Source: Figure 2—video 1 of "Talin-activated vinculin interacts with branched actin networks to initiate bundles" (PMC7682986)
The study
The authors use purified proteins, with no cells, to test how full-length vinculin, activated by a talin fragment (VBS1), affects the organization and dynamics of actin networks nucleated by the Arp2/3 complex.

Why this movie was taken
It is the vinculin-free reference for the patterned-network experiments (label in the frames: "Unperturbed Actin Networks"). Glass is protein-repellent except for printed patterns coated with WASP-pWA, which activates Arp2/3. Left panel: a continuous (full) ring pattern, 100 nM Arp2/3. Right panel: a ring made of separate dots, 130 nM Arp2/3. Both contain 0.8 µM actin and 2.4 µM profilin; capping protein is omitted. The cyan signal is fluorescently labelled actin (Alexa-538 in the caption, Alexa568 in the methods); vinculin is not present. Imaging is probably widefield fluorescence, as the methods describe for patterned networks. The printed clock runs from 0 to 46 min; the methods say imaging began after 15 min, so 0 may not be the start of the reaction. Scale bar 10 µm.

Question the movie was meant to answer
Without vinculin, where does actin assemble on and around full and dotted ring patterns, and how are the filaments arranged over time?

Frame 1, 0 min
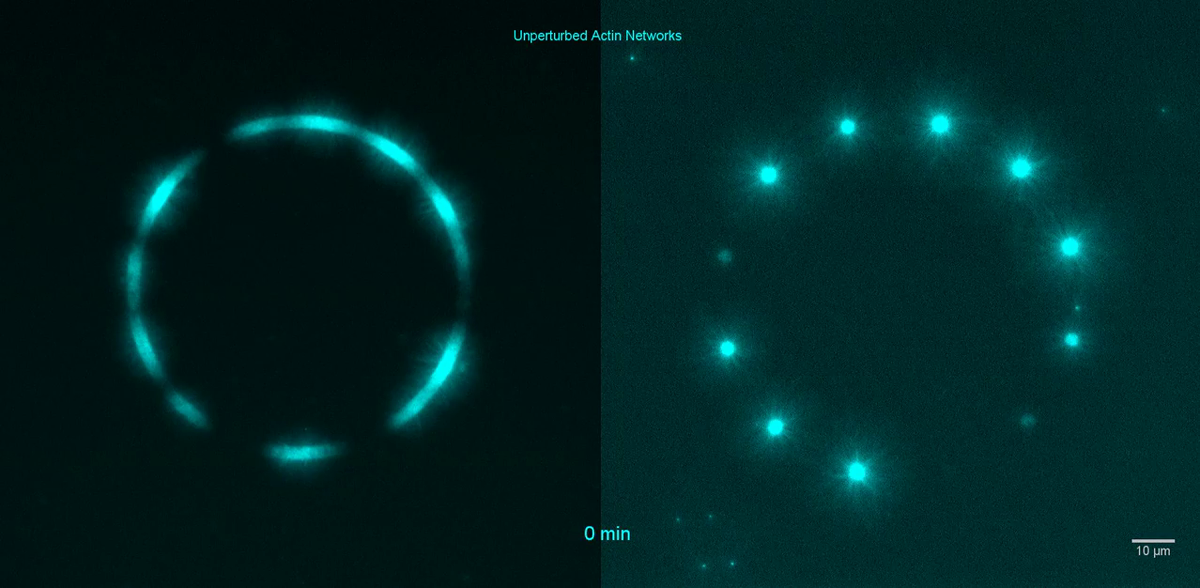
This is a minimal, cell-free actin system in which geometry comes from where the activator sits. On the printed pattern, WASP-pWA activates Arp2/3, which in known biochemistry binds the side of an existing filament and starts a daughter branch at about 70°, so nucleation feeds on itself. Profilin suppresses spontaneous nucleation in solution and delivers monomers to barbed ends. With no capping protein, those ends should keep elongating beyond the activator. The movie asks where actin accumulates and how filaments arrange themselves without vinculin, which sets the reference for judging any vinculin-dependent bundling or reorganization.

Assembly is already well under way at clock 0. On the full ring, actin is concentrated in dense arcs separated by dim or empty gaps, so nucleation is uneven along the pattern, perhaps through patchy pWA coating or sparse primer filaments. A fine fringe extends from the arcs toward both the inside and outside of the ring. Nine dots carry dense cores, most with clear asters of radiating filaments, whereas two remain faint, consistent with late or weak nucleation. The cores are probably branched networks and the rays filaments growing barbed end outward, though branches and polarity are not resolved here. The ring interiors show no obvious organized network yet.

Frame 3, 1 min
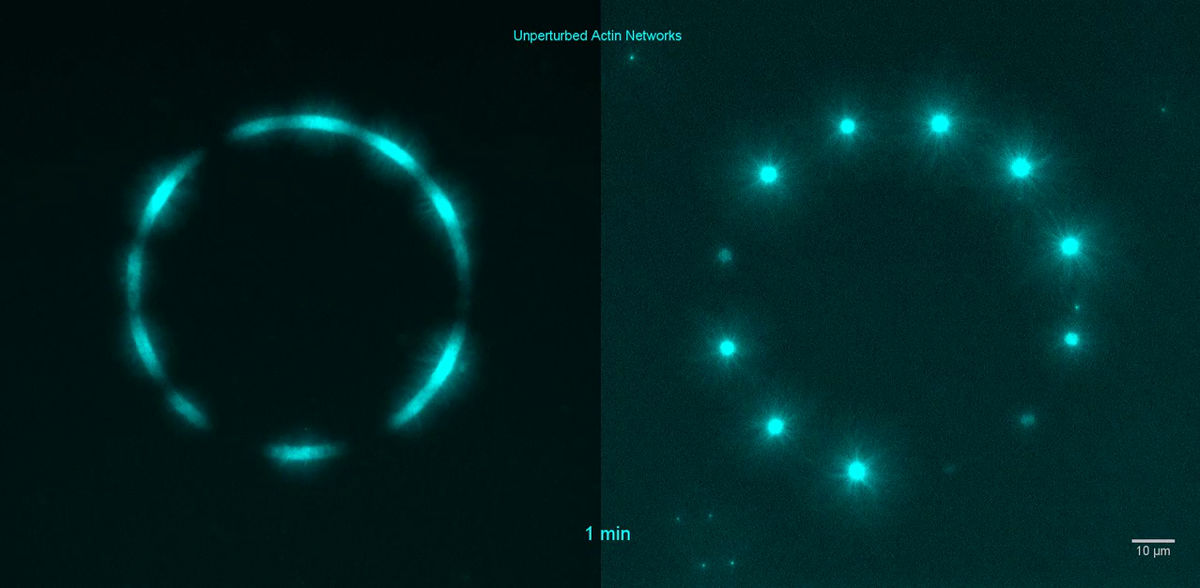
Actin assembly is starting at different times on different dots. A twelfth dot, in the previously empty position between the brightest aster at the bottom of the ring and its faint neighbour, now carries a barely detectable actin patch. It fits the regular spacing of the pattern, so it is probably a real start. The two weak dots also gain a little signal while still lacking clear rays.

This staggering is what primer-dependent nucleation would produce. A pWA-coated dot probably waits for a mother filament to form or land nearby, which profilin makes rare. Once one is present, each branch offers new sides for Arp2/3. Less pWA on the late dots could also delay them.

The established asters keep dense cores, and their rays are slightly clearer, though a small focus change could contribute. The full ring still shows its 0 min image, so this step cannot say whether its arcs have begun to spread into the gaps.

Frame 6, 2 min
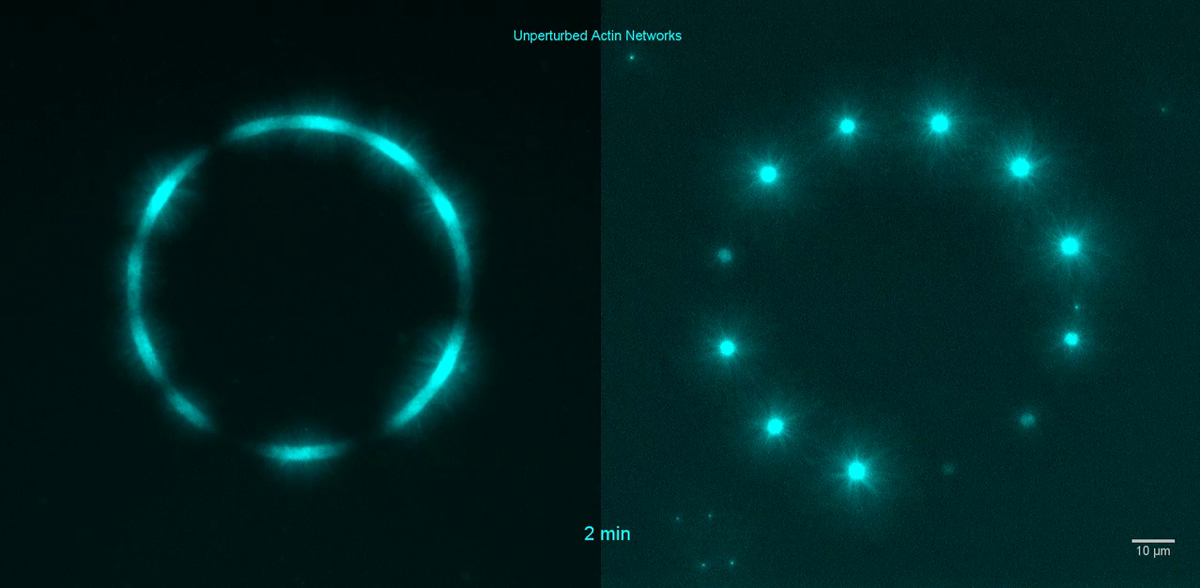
Branched actin is now spreading along the full ring into stretches that had stayed empty. In two minutes the three darkest gaps each lost about 3 µm, so the arcs' tips advanced by roughly 1 to 1.5 µm each. The bottom arc lengthened at both ends, and faint actin now reaches into the upper-left gap, which still measures about 7 µm. Filaments growing off an arc's edge probably land on unused pWA and serve as mothers for new Arp2/3 branches, so the network advances like a front. That favours scarce primers over missing pWA as the cause of these gaps, although weaker coating could still slow them. The gap on the right behaves differently: it already held faint actin and brightens along its whole length, so a few filaments there are probably multiplying in place.

The fringe on both sides of the brightest arcs is longer and resolves into fine, roughly parallel strands pointing away from the ring, as expected if uncapped barbed ends keep elongating beyond the activator.

The twelfth dot has brightened, confirming a real start. It and the two other weak dots still lack clear rays; isolated by bare glass, each probably had to wait for its own primer.

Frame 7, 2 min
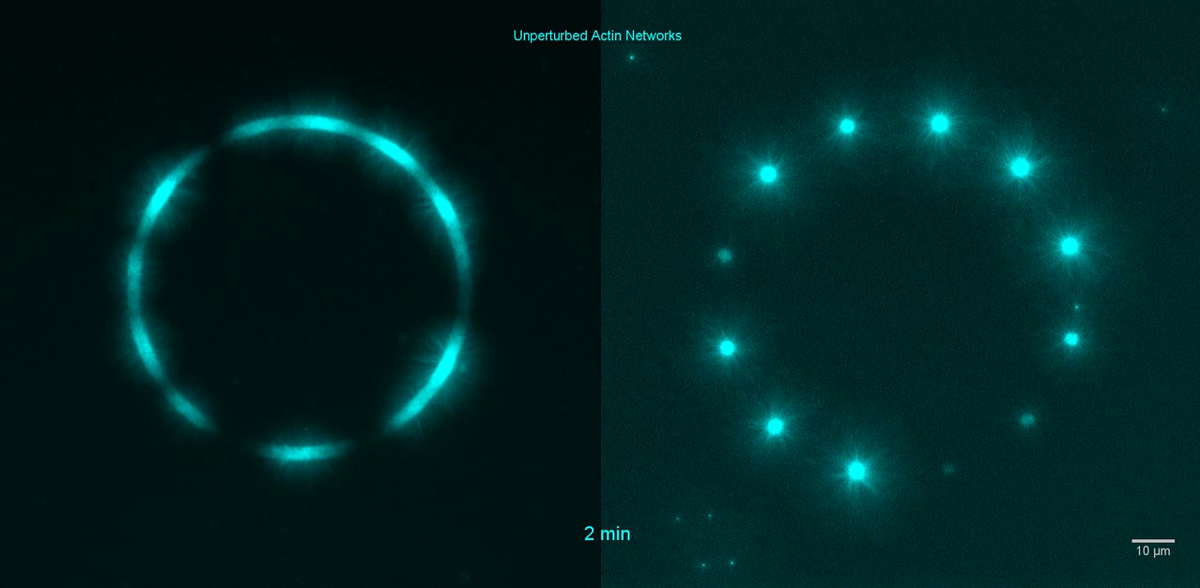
The actin networks did not measurably change between these two frames. Both carry the 2 min stamp, so they probably show the same time point or two moments only seconds apart. The arc ends and the gaps along the full ring stay where they were, the three weak dots gain no visible actin or rays, and the asters keep their reach. The strands beside the lower-right arc look slightly crisper, but they are no longer and no more numerous, so this is an image-quality difference rather than new filament growth.

This pause therefore says nothing about assembly having stopped, and it neither supports nor weakens the idea that branching spreads along the pattern from existing arcs. Testing that needs a later clock time, when the gaps should narrow from their edges if neighbouring filaments supply the primers.

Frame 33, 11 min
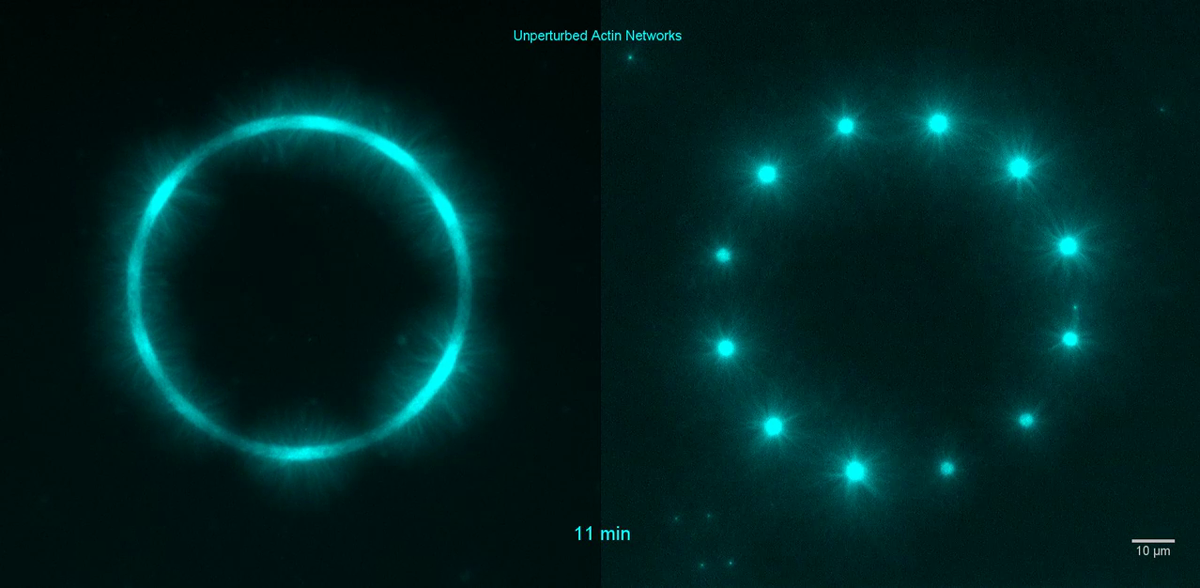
Branched actin has now filled the whole printed ring, so the earlier gaps did carry usable pWA and had probably been waiting for mother filaments. The widest gaps closed from both edges, each tip advancing at close to 1 µm per minute, and met by about 8 min. That is near the speed expected of free barbed ends here, so filament growth along the pattern may set the pace of the front. The last bridges are thin and taper away from the older arcs. The original arcs remain densest, so early differences in nucleation, or in coating density, are still recorded in the network.

Filaments have meanwhile grown into a fringe reaching up to roughly 10 µm on both sides of the ring, longest beside the old arcs and short at the newly closed gaps, fitting filament age. The strands stay fine and mostly perpendicular to the ring, and the centre stays empty.

All twelve dots now hold compact actin cores. The three late starters have brightened but remain smaller, with short, faint rays. Older asters keep separate cores, but filaments from neighbours already meet: thin strands join the two top dots and the pair on the upper right.

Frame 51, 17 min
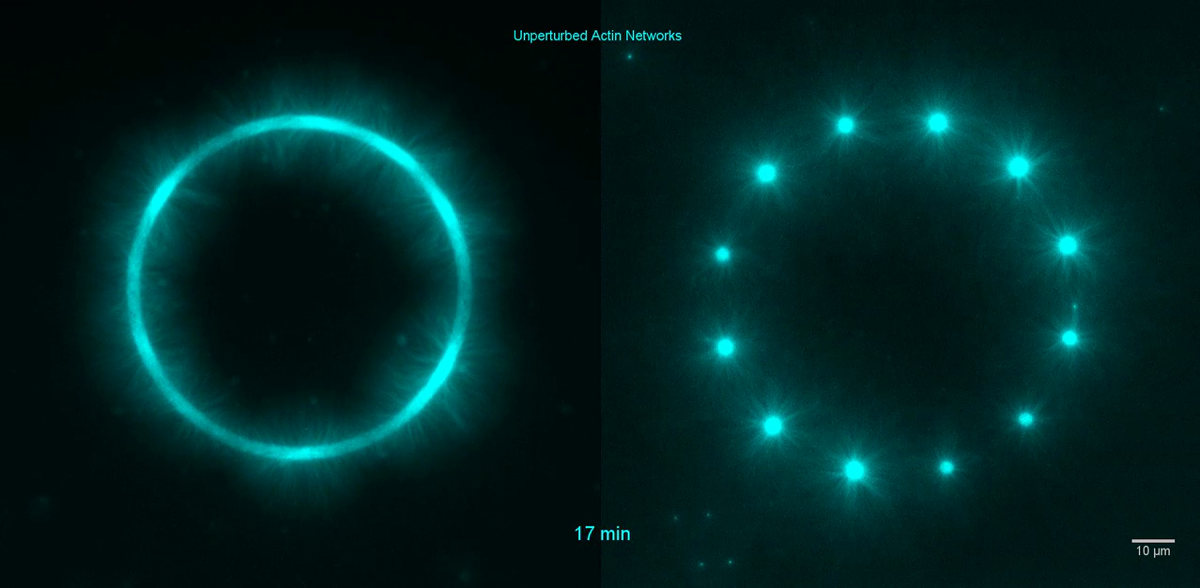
The uncapped filaments are still elongating, and the fringe on the full ring now reaches perhaps 13 to 15 µm, a gain of about 3 µm in six minutes. The edge has moved at about 0.5 µm per minute, only slightly slower than the 0.6 µm or so per minute over the first ten minutes. Both are below the 1 to 1.5 µm per minute expected of free barbed ends in 0.8 µM actin. The slowdown is therefore mild so far. Monomer may be lower close to the ring, as measured around other pWA patterns where dense assembly consumed it locally (PMC5608943), and tilted, curved or out-of-focus filaments would also shorten the apparent reach. The late-filled stretches have thickened and grown their own fringe, making the ring more even, while the oldest arcs remain densest. The strands stay fine and largely radial, and the centre stays empty.

On the dotted ring, the strands joining neighbouring asters are easier to see between the two top dots and along the upper-right side. Filaments growing outward from opposite cores would overlap antiparallel, but polarity is not visible. These contacts remain thin, with no thick bundle forming. The late dots gain longer rays, so they too now send out filaments.

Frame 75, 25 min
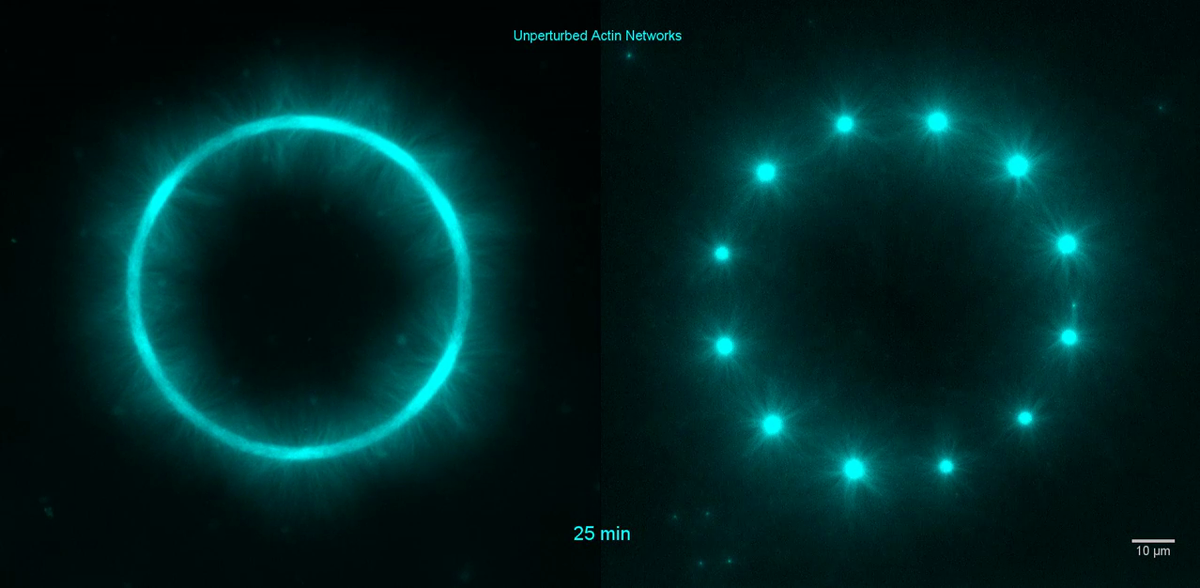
The uncapped filaments keep adding actin, but the fringe on the full ring now gains more in density than in reach. It extends only a few micrometres further, to roughly 15 µm on the inner side, while thickening all around the ring, so the empty centre has shrunk and become rounder. Shorter filaments from the late-filled stretches are probably catching up while the oldest tips slow. This fits a falling monomer supply, though sparse tips lost in out-of-focus haze could also hide growth. The strands still look fine and mostly radial, without merging into thick bundles.

On the dotted ring, the contacts between asters have strengthened modestly. Curved strands link the top two dots more clearly, and faint links persist along the upper-right side. Filaments spanning gaps of about 20 µm should bend easily, since actin's known persistence length is near 10 µm. The late dots remain smaller with sparse rays, and each core stays a separate aster: without vinculin, overlap alone has not produced robust bundles so far.

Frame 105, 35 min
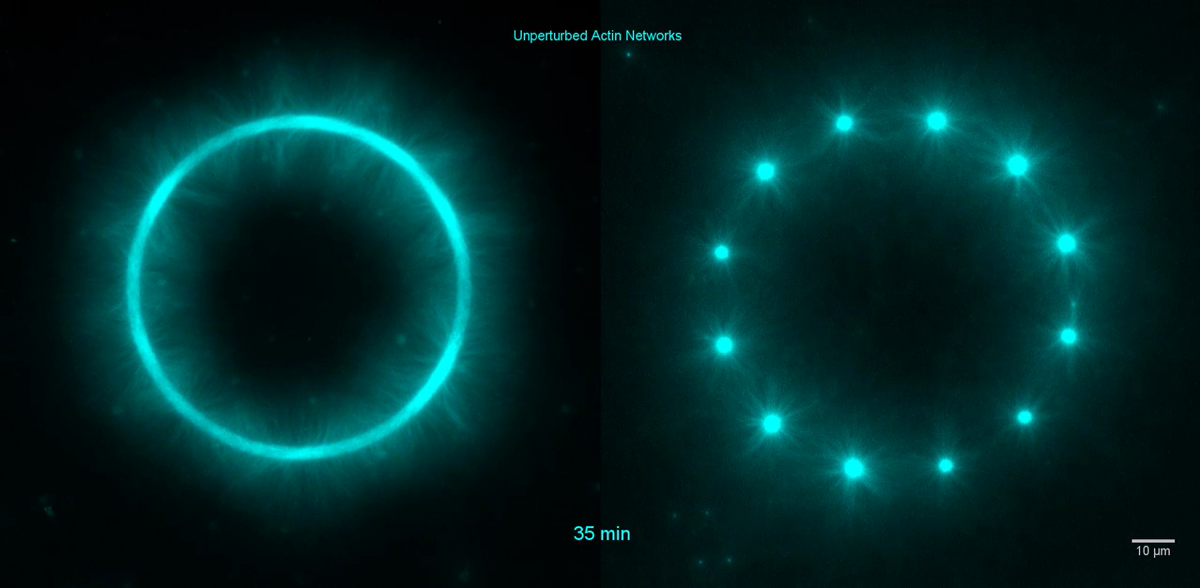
Actin assembly on the full ring has slowed but has not stopped. Over ten minutes the fringe advances about 2 to 2.5 µm, roughly 0.25 µm per minute, and actin 10 to 16 µm inside the ring increases by about 40%, shrinking the empty centre. Barbed ends are thus adding subunits at a fraction of the rate expected at the starting monomer concentration, so monomer has probably been drawn down without being exhausted. Part of the gain could also come from shorter, younger filaments filling in behind older tips. Subunit exchange would go unseen.

The dotted ring is closer to a plateau. Most established asters hardly brighten beyond their saturated cores, and only the faint outer parts of their rays still gain. The late dot on the left side still brightens, while the other two late starters change little. Shared monomer may have run low before they could catch up, although less pWA would also fit.

The strands linking the top two dots and the upper-right pair persist without clearly thickening, and fainter ones now reach the twelfth dot from both neighbours. Without vinculin, ten more minutes of filament contact has not gathered these links, or the full ring's fine, mostly radial fringe, into robust bundles.

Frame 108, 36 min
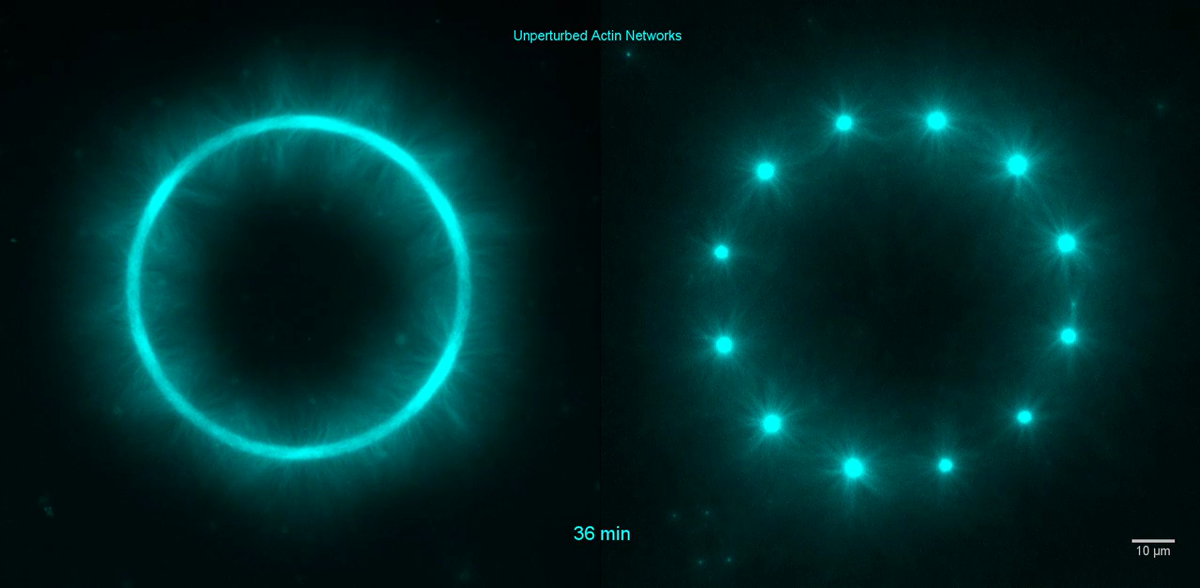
The actin networks change too little over this minute to see by eye, which fits the slow growth already described. The full ring's fringe keeps nearly the same reach on both sides, with at most about half a micrometre of advance. The whole field of that panel, including bare glass, becomes slightly brighter at once, so its greater haze is an image-level shift and not new actin.

At the starting monomer concentration, free barbed ends would be expected to advance about 1 to 1.5 µm per minute. The small advance therefore fits a reduced monomer supply, but only weakly, because the edge is diffuse and part of the apparent gain may come from the brighter background.

On the dotted ring, the cores keep their size ranking and the faint links between neighbouring asters persist without thickening. One minute is too short to add much to the case against bundling without vinculin, but nothing here contradicts it.

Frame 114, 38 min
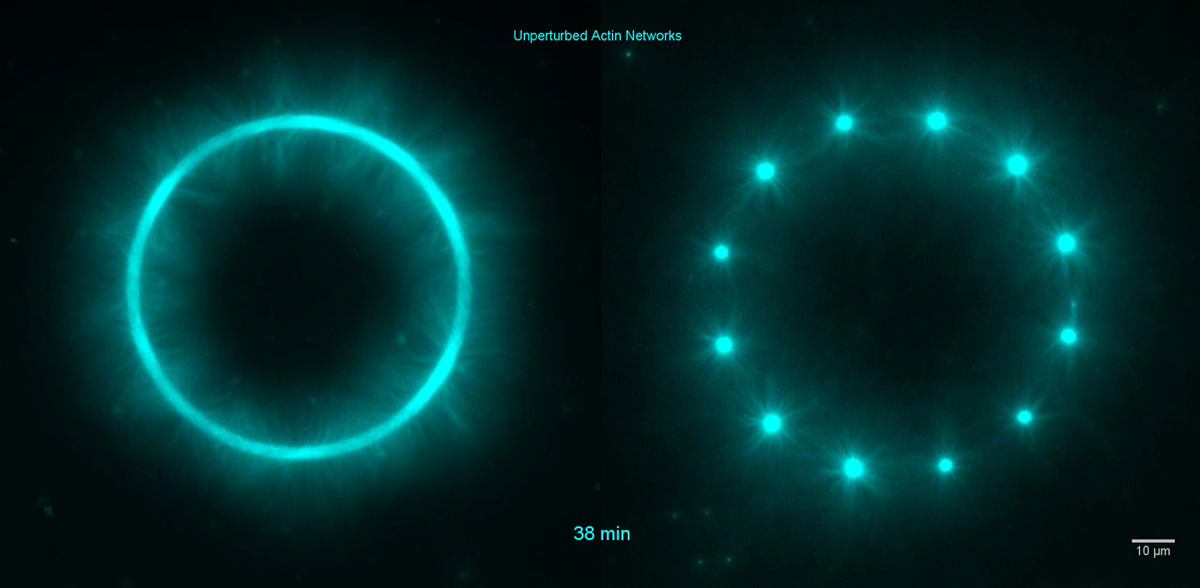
The fringe on the full ring is growing only very slowly. At the starting monomer concentration, free barbed ends would be expected to gain about 2 to 3 µm in two minutes, yet its edge advances by no more than about 0.3 µm and the empty centre keeps nearly its size. This supports a reduced monomer supply somewhat better than the previous one-minute comparison did, although sparse tips above the focal plane could still be missed.

Several of the more distinct strands, such as those inside the upper-left arc and outside the lower-right arc, keep nearly the same position and direction. Their bases are probably held in the branched network on the pattern while crowded neighbours limit their bending. They may be small groups of filaments rather than single ones, which this image cannot separate, but they do not visibly gather into thicker bundles.

On the dotted ring, the asters and the faint links between them are likewise unchanged.

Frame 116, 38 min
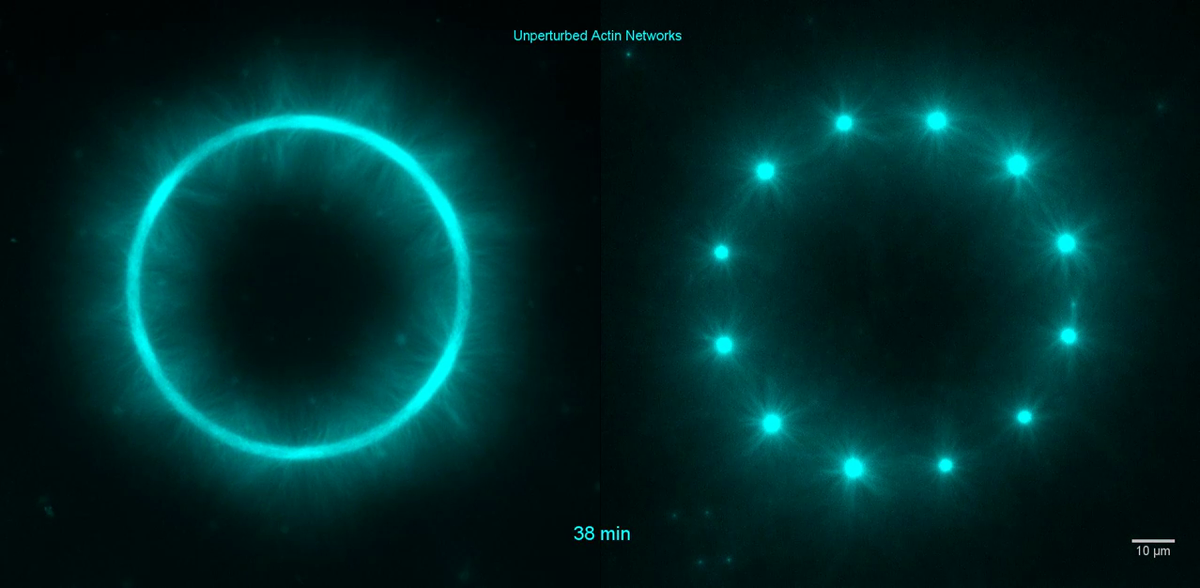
Neither panel has a new image here: both frames share the 38 min stamp and show the same networks. The full ring's fringe, its empty centre and the dotted ring's asters with their faint links are therefore identical by construction.

This interval cannot strengthen or weaken the case for monomer depletion, and it says nothing about filament motion, anchoring, zipping or subunit exchange. Those need a comparison between separately recorded images.

